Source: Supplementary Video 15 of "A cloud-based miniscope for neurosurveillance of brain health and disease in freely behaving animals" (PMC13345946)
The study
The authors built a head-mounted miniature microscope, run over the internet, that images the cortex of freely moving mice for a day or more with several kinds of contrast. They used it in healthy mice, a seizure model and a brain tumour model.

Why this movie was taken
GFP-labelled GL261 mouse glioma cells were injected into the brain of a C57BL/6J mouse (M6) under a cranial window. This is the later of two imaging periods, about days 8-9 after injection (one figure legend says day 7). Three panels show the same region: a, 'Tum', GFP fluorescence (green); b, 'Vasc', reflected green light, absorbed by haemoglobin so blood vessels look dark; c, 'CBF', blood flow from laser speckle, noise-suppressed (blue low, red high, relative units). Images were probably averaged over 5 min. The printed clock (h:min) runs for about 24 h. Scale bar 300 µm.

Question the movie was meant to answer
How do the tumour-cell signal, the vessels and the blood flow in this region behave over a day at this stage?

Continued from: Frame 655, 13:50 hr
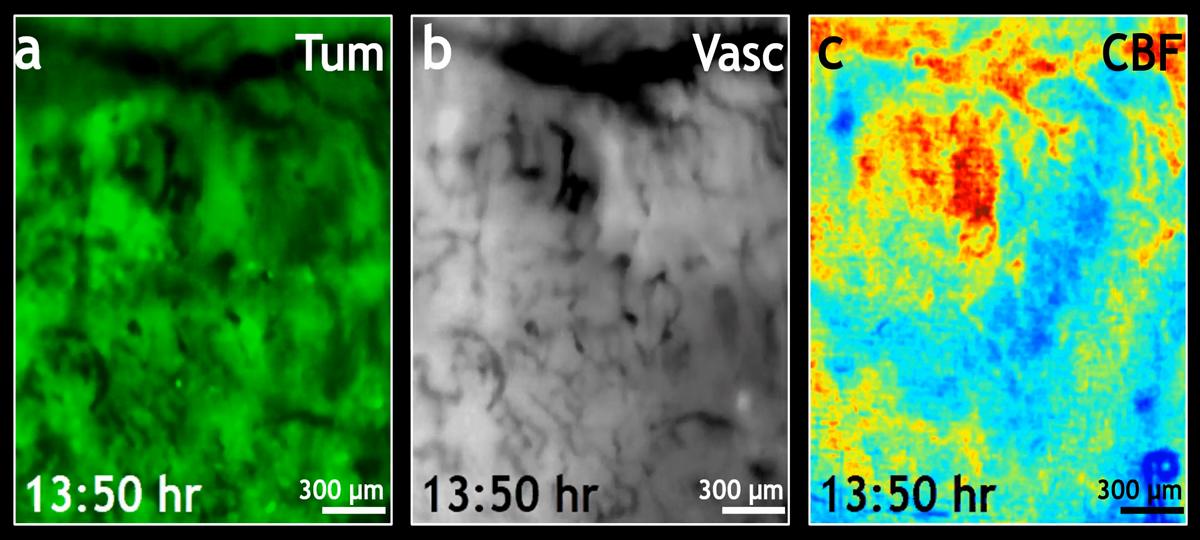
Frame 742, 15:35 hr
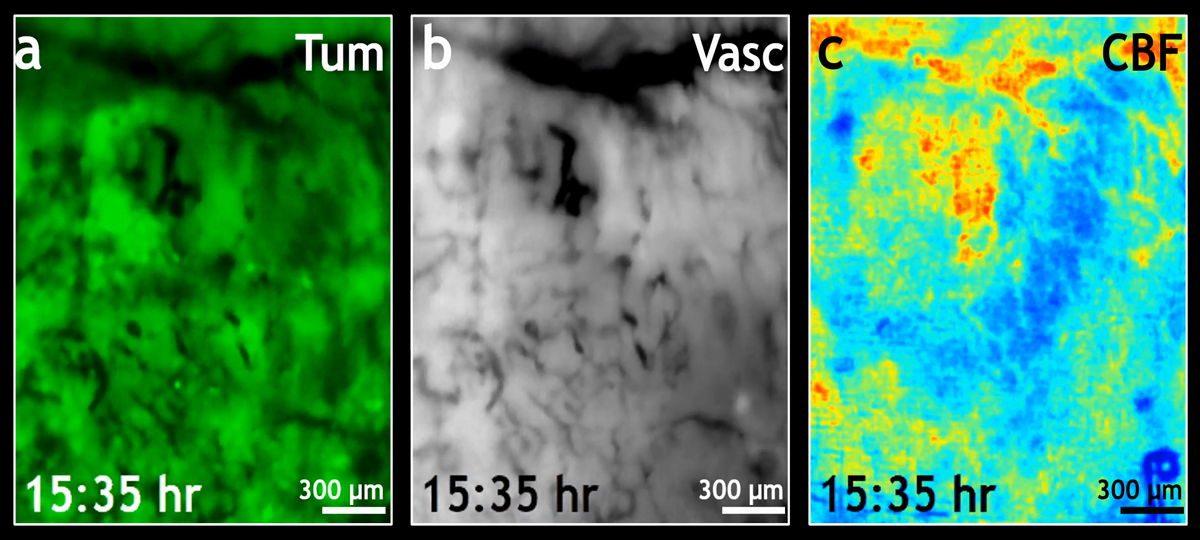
The circulation largely holds its high state, drifting down only slightly, while small vessels near the poorly perfused band empty and refill on their own. Relative flow eases by roughly a tenth from 13:50 to 15:35, with a short dip at 15:20 and a partial recovery after it. Sustained activity or arousal could maintain this, with a little more arteriolar tone or less head motion accounting for the slow decline.

Between patch and band, the dark vessel end fades by about 14:15-14:20 and stays faint for nearly an hour. At 15:15 it darkens again within about one 5-minute step, together with an elongated segment just below, and both persist to 15:35 in the haemoglobin and GFP views. Regional flow changes little at either moment, so a flow-driven washout is unlikely. Local plugging and release, or rerouting through a shared branch, would explain why both fill together; the abrupt return in two neighbours is far too fast for new vessel growth, and other vessels stay steady, which makes focus a weaker explanation.

In the patch, the main kinked vessel stays broad and dark and enlarges slightly more, while its smaller neighbour pales, suggesting that blood is being redistributed toward the main path. The broad GFP pattern holds.

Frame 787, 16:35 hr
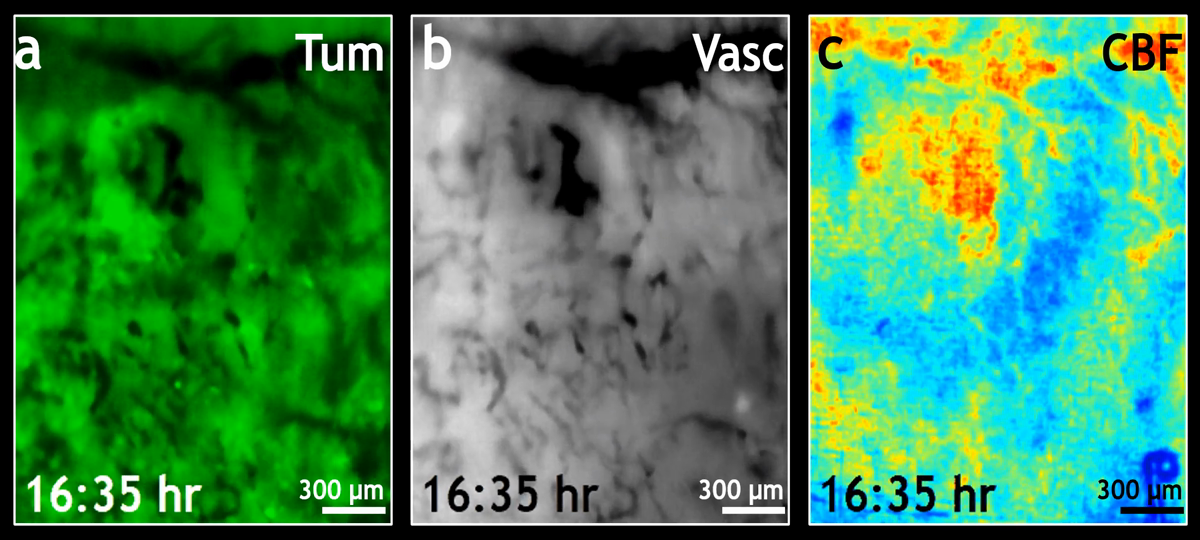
The circulation leaves its long high state for two short troughs, and the main kinked vessel in the well-perfused patch narrows and swells with them. Relative flow plunges by 15:40, stays low to 15:50, rebounds within a step by 15:55, plunges again by 16:05, then recovers by 16:15 to a high that holds through 16:35. Brief rests broken by arousals could do this through arteriolar tone or blood pressure, with head motion possibly adding to the highs.

The kinked vessel's dark area shrinks by about a tenth at each low and gaps reopen in its loop; it is broadest at 16:35, with the gaps nearly closed and an apparent width near 100 µm. Such reversal within minutes favours changing diameter or red-cell filling over leaked blood. Even at the troughs, however, it remains several times its extent during the low states of the first nine hours, so a lasting enlargement underlies the quick swings. Relative flow in the patch also stays closer to that of the large vessel at these lows than it did earlier, fitting a path that now drains or feeds the patch more freely.

The dark vessel ends nearer the band weaken somewhat in the first trough and recover, but remain visible throughout. The coarse GFP layout holds.

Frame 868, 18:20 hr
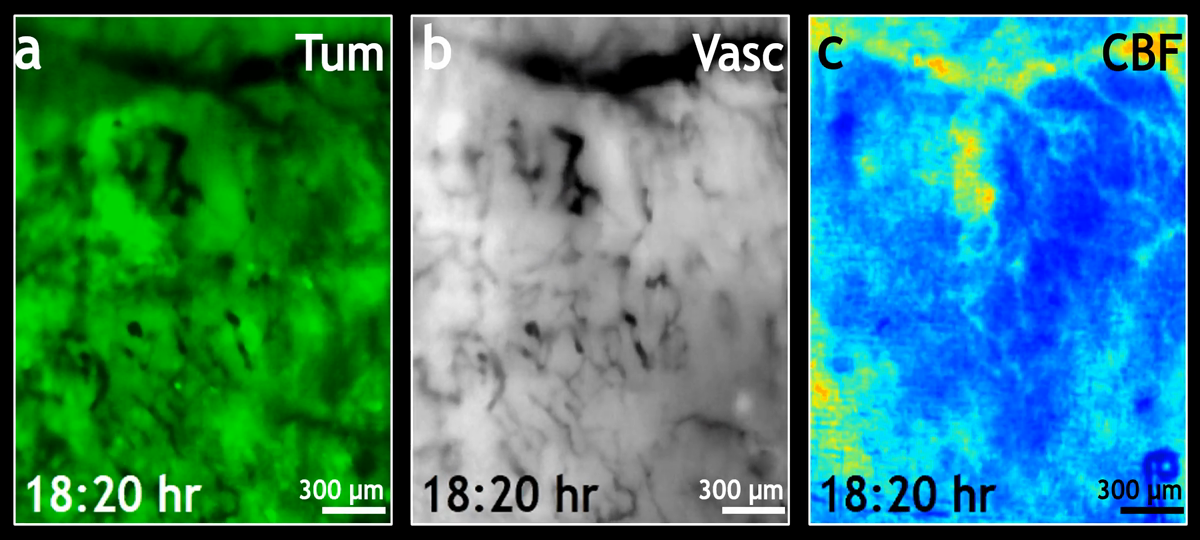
The circulation leaves its high state in steps, and one branch of the large vessel drops out as it does. Relative flow peaks at 17:05, eases by 17:25 and is low by 17:40-17:45; it recovers only slightly at 18:00 and is low again at 18:20. A longer rest, with higher arteriolar tone or lower pressure, could explain this, with less head motion contributing.

The main kinked vessel in the patch follows closely. It narrows slightly with a small flow dip at 16:55, is broadest at 17:05, then thins as flow falls and keeps thinning to 18:20, with a gap open in its loop. This fits filling or diameter set largely by regional supply.

The branch descending from the large vessel still carries a clear flow trace at 17:10, but by 17:45-18:20 it is barely distinguishable, although it stood out in earlier low-flow states such as 11:00. Other branches, a small loop below the patch and fine channels through the band remain visible, which argues against blur alone; rerouting or obstruction is possible. The elongated segment nearer the band darkens while flow is still high and is darkest near 17:35, so slowing flow did not start its filling.

The tissue pales and GFP brightens, fitting less blood. The coarse GFP layout holds, but tissue between the kinked and large vessels is now relatively brighter than early in the day, and it also absorbs less light, so lost blood there is the simplest reading.

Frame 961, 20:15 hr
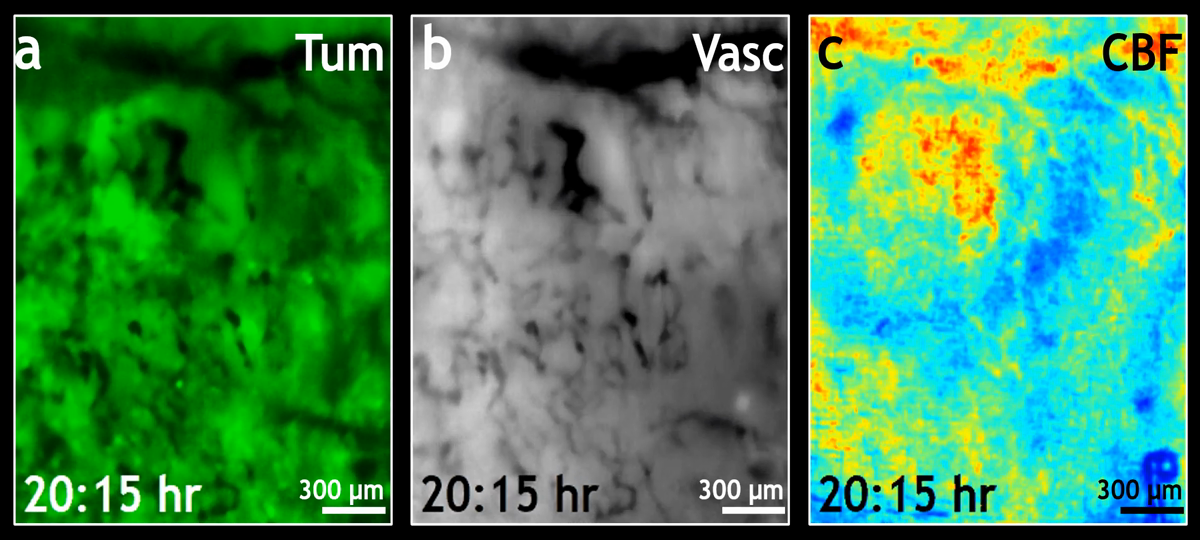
The circulation stays mostly low for over an hour and a half, broken by two pulses, then surges, and most small vessels here fill and empty with it. Relative flow pulses at 18:25-18:35, is lowest at 18:40, stays low through most of 19:00-19:40, pulses at 19:45-19:50, drops at 20:00 and is high from 20:05 to 20:15. A long rest with brief stirrings, then arousal acting through arteriolar tone or pressure, could produce this, with head motion possibly adding to the pulses.

The main kinked vessel follows: it broadens at 18:30, narrows with an open gap through most of 18:55-19:55, then is broad with the gap nearly closed at 20:15. A fine tuft near the band also darkens at 18:35 and 20:15.

The dark vessel ends near the band behave the same way in this period. They darken with the 18:30 pulse, shrink and pale during the low state and are darkest at 20:15, so here they fill with regional flow rather than collecting red cells when it slows. Their earlier independent changes therefore point to a local block that comes and goes, not a fixed opposite response. A short channel leaving the kinked vessel becomes clearer by 19:20 and persists, probably an existing path filling. GFP dims slightly at 20:15, but its coarse layout holds.

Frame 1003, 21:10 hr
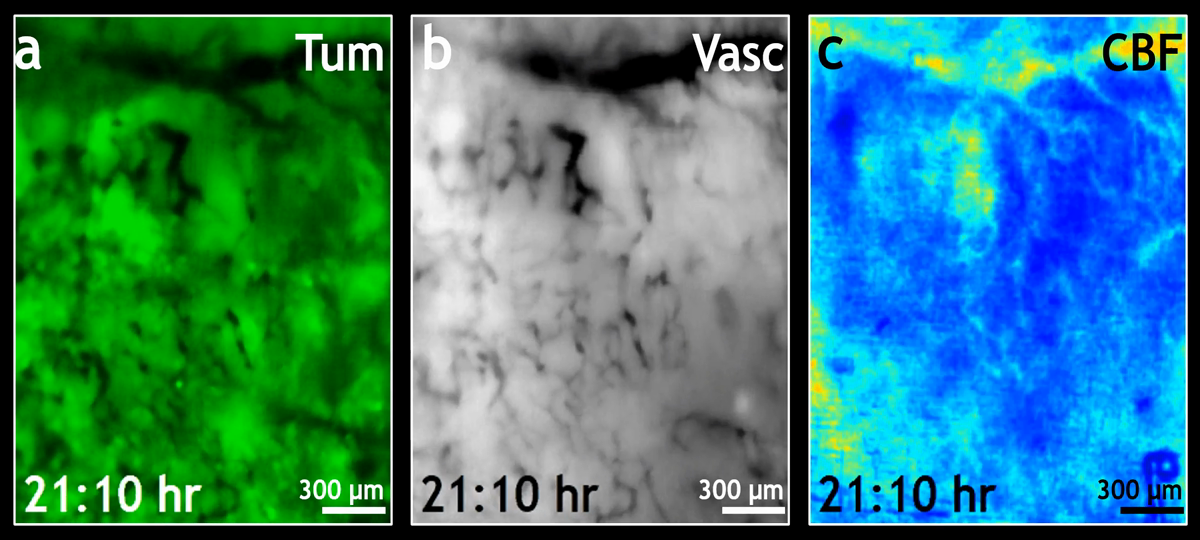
The circulation peaks, then withdraws from the tissue in steps, leaving flow concentrated in a few main paths. Relative flow rises slightly to 20:25, eases by 20:40, partly rebounds at 20:50, then falls through 21:00 to a deep low at 21:10. A return to rest interrupted by a brief arousal could do this through arteriolar tone or pressure, with less head motion contributing.

The main kinked vessel is broadest near the peak, then thins, and its gap reopens from 21:00 to 21:10. The strongest flow left in the patch lies along this vessel, so it probably remains a through-path even when narrowed, rather than a stagnant pool. The large vessel and a small loop below the patch also keep flowing.

The short channel leaving the kinked vessel pales by 21:10, and the dark vessel end nearer the band shrinks, so low flow can empty small vessels too. Tissue pales and GFP brightens slightly, fitting less blood; the GFP layout holds.

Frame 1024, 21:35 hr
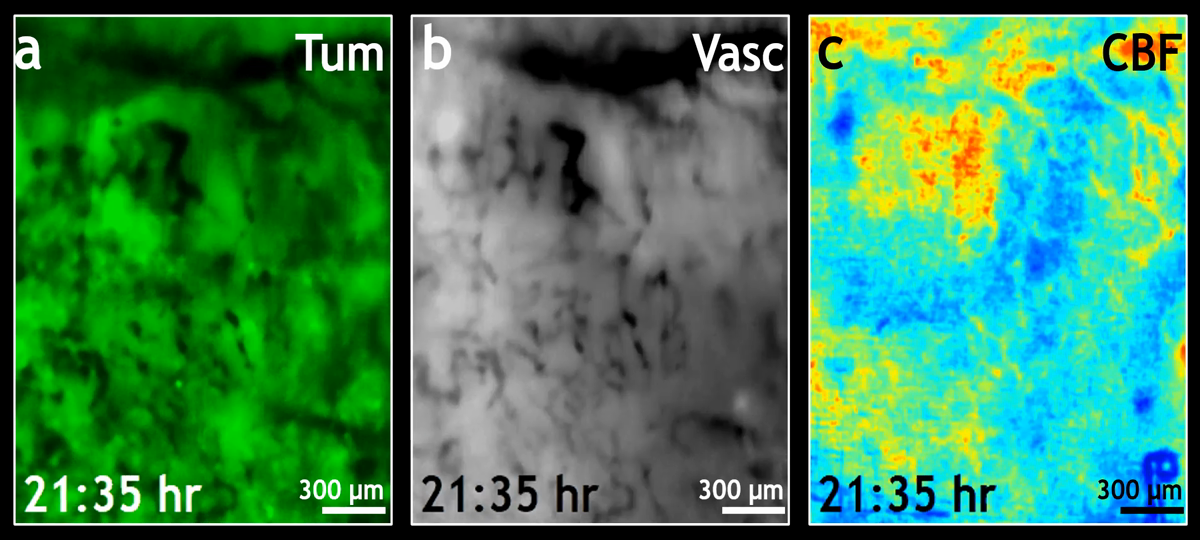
The circulation waits in its low state, then surges within about one 5-minute step. Relative flow stays low through 21:25, then jumps by about half by 21:30 across the large vessel, its branches, the well-perfused patch and the surrounding tissue, and holds near that level at 21:35. Arousal acting through arterioles or blood pressure probably drives it, with head motion possibly adding. The poorly perfused band gains about as much in proportion but remains the least supplied.

Blood volume appears to build more gradually. Tissue absorption increases slightly by 21:25 and keeps growing to 21:35, after flow has levelled off; the main kinked vessel closes its gap by 21:30 and is broadest at 21:35. Continued dilation or slower filling of draining vessels could do this. It is not a consistent delay, however: over the recording so far, absorption and vessel filling mostly rise and fall in the same 5-minute image as flow. Fine vessels also soften at 21:35, so focus may contribute to the apparent width, and illumination to the darkening. Whether this vessel feeds or drains the patch stays open.

The dark vessel ends near the band persist and darken through the surge. GFP dims around the kinked vessel, fitting absorption by blood, and its coarse layout holds.

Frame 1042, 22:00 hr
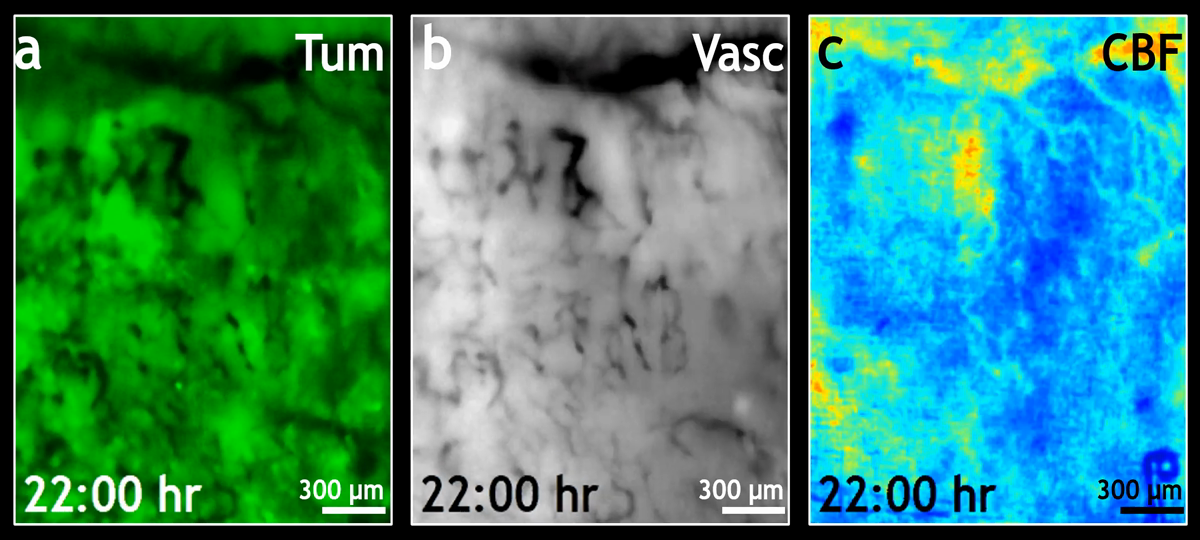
The circulation gives up this surge in steps and begins to retreat into a few main paths. Relative flow holds through 21:40, eases by 21:45 and drifts down through 21:55 before falling further at 22:00, when it is intermediate rather than fully low. A brief arousal fading into rest could do this through arteriolar tone or pressure, with less head motion contributing. At 22:00 flow is strongest in the large vessel and along the main kinked vessel, again suggesting a through-path, while the poorly perfused band broadens.

Blood volume falls over the same period. The tissue starts to pale at 21:40, while flow is still at its plateau, and keeps paling; the kinked vessel narrows in parallel until a small gap reopens in its loop by 22:00. Blood content therefore does not trail flow on this descent, so filling and flow have no fixed order within the 5-minute averages.

Fine loops near the band become crisper, perhaps because less surrounding blood masks them, though focus may contribute. The dark vessel ends there persist, slightly reduced at 22:00. GFP brightens slightly without changing its coarse layout, fitting less absorption rather than tumour growth.

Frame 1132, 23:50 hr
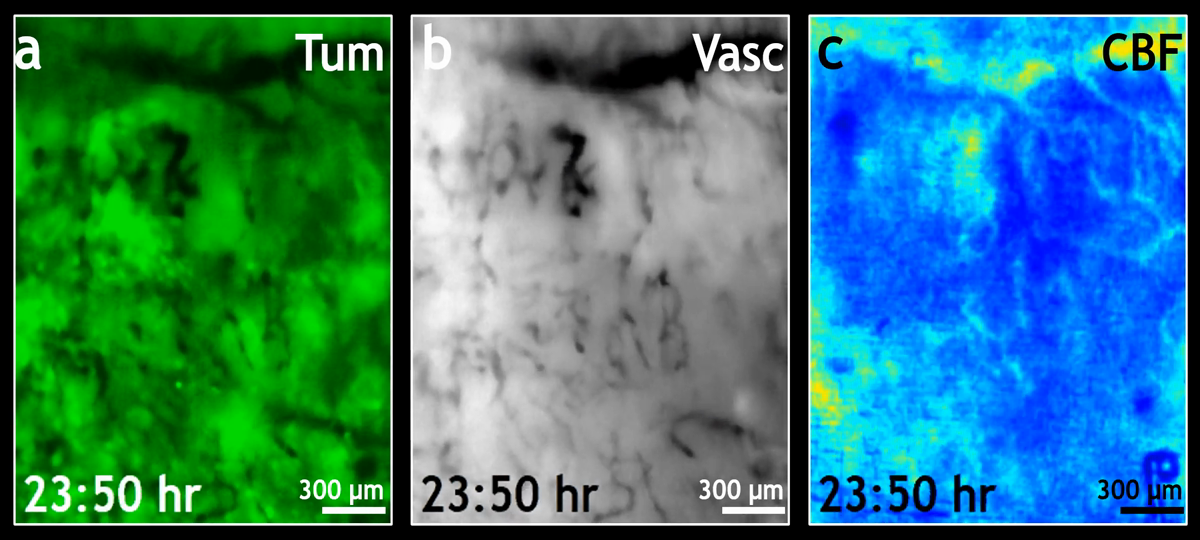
The circulation makes one more surge and a last brief pulse before ending the day low, while small vessels redistribute blood partly on their own course. Relative flow is low by 22:05, rises gradually from 22:40 to a peak at 22:55, and is low from 23:05 apart from a single-step pulse at 23:30. Brief arousals between rests could do this, with head motion possibly adding to the peaks.

The main kinked vessel is full at 22:55 and thinner from 23:05 to 23:15. Its lower end begins to darken at 23:20, before the pulse, deepens with the pulse at 23:30 and stays dark afterwards at low flow, so local drainage, rerouting or slow-moving red cells probably add to regional supply. One limb of a curved vessel farthest from the large vessel shows at 22:55, pales, then fills at 23:30 and keeps its blood to 23:50, while the paired dark ends near the band pale from 22:55. Such opposite changes in one view make focus an incomplete explanation.

Across the day, flow changed most and fastest, small-vessel filling changed partly independently, and the kinked vessel remains much larger than at the start. The coarse GFP layout persisted and the bright fraction of the field did not grow, so this recording shows no clear tumour spread, although the local pattern drifted.

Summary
Blood reaches this glioma-bearing cortex through shared upstream arteries, and local vessels set how much each part receives. Flow was mostly low with brief pulses for the first ten hours, apart from surges around 02:50-03:20, 06:50 and 08:40. It was high from about 11:40 to 17:35, broken by two short troughs at 15:40-15:50 and 16:05-16:10, then mostly low with shorter surges. Some changes took about one 5-minute step (drop at 03:25, rises at 10:15 and 21:30); the 06:35-06:50 rise took about 15 minutes. The timing probably follows arousal or activity: in a healthy mouse recorded with the same microscope (Supplementary Video 9), flow averaged about a quarter to a third higher when moving or running than when minimally mobile, though motion may add to the signal. Sleep may complicate this, since it raised cortical blood volume in head-fixed mice (PMC7758068). From low to high states the patch and the poorly perfused band both rose by roughly 1.7-1.8 times, so the band stayed least supplied but not unresponsive.

Tissue absorption rose with flow, mostly in the same image, and GFP dimmed as blood absorbed its light. From about 10:00 the main kinked vessel enlarged, and patch flow rose relative to the large vessel. GFP kept its coarse layout.

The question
The movie answers this partly. Flow is the most variable signal, with clear swings at 03:20-03:25, 06:30-06:50, 15:35-16:35 and 21:25-22:00. Visible vessels change on two scales: filling varies within minutes to hours, and the pattern drifts over the day (00:00, 11:25, 20:15, 23:50). Focus drift could explain part of that drift, and true remodelling cannot be separated from refilling here. The earlier period (Supplementary Video 14), apparently the same field, shows smooth branching vessels and separate tumour cells, so the kinked network probably arose between the two. GFP brightness varies inversely with blood content. Its bright fraction stays near 28-30% at matched low flow, so I see no clear spread. Locally, a bright area beside the patch dims slowly, while tissue between the kinked and large vessels brightens as absorption there falls. Slow or deep growth and changes in cell number remain unresolved, and the cause of the flow swings is inferred.

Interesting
1. The main kinked vessel's dark area grows several-fold between about 10:00 and 17:00. It swings with flow, yet at 23:50, with low flow, remains about four times its 00:00 extent. It may be enlarging as a tumour through-path, or leaking slightly. I am fairly sure of the change, unsure of the cause. Two-photon angiography with injected dextran would separate diameter from leakage.

2. The descending branch of the large vessel, fast and dark at 00:00, loses haemoglobin contrast during the first half-day. Its flow trace, still clear at 17:10, is nearly lost by 17:45 and stays faint at 20:15 although the patch is well supplied. Flow may have been rerouted by compression or clotting. Confidence is moderate: both signals agree, but depth may matter. Depth-resolved imaging with red-cell tracking and a platelet label could test this.

3. Small dark vessel ends near the band sometimes follow flow (18:30, 20:15) and sometimes do not: one faded for nearly an hour from 14:15, then refilled with a neighbour at 15:15 at almost constant flow. Intermittent plugging could cause brief local hypoxia. I am fairly sure of the mismatch, not of plugging. Labelled red cells and leukocytes with an oxygen probe would test it.

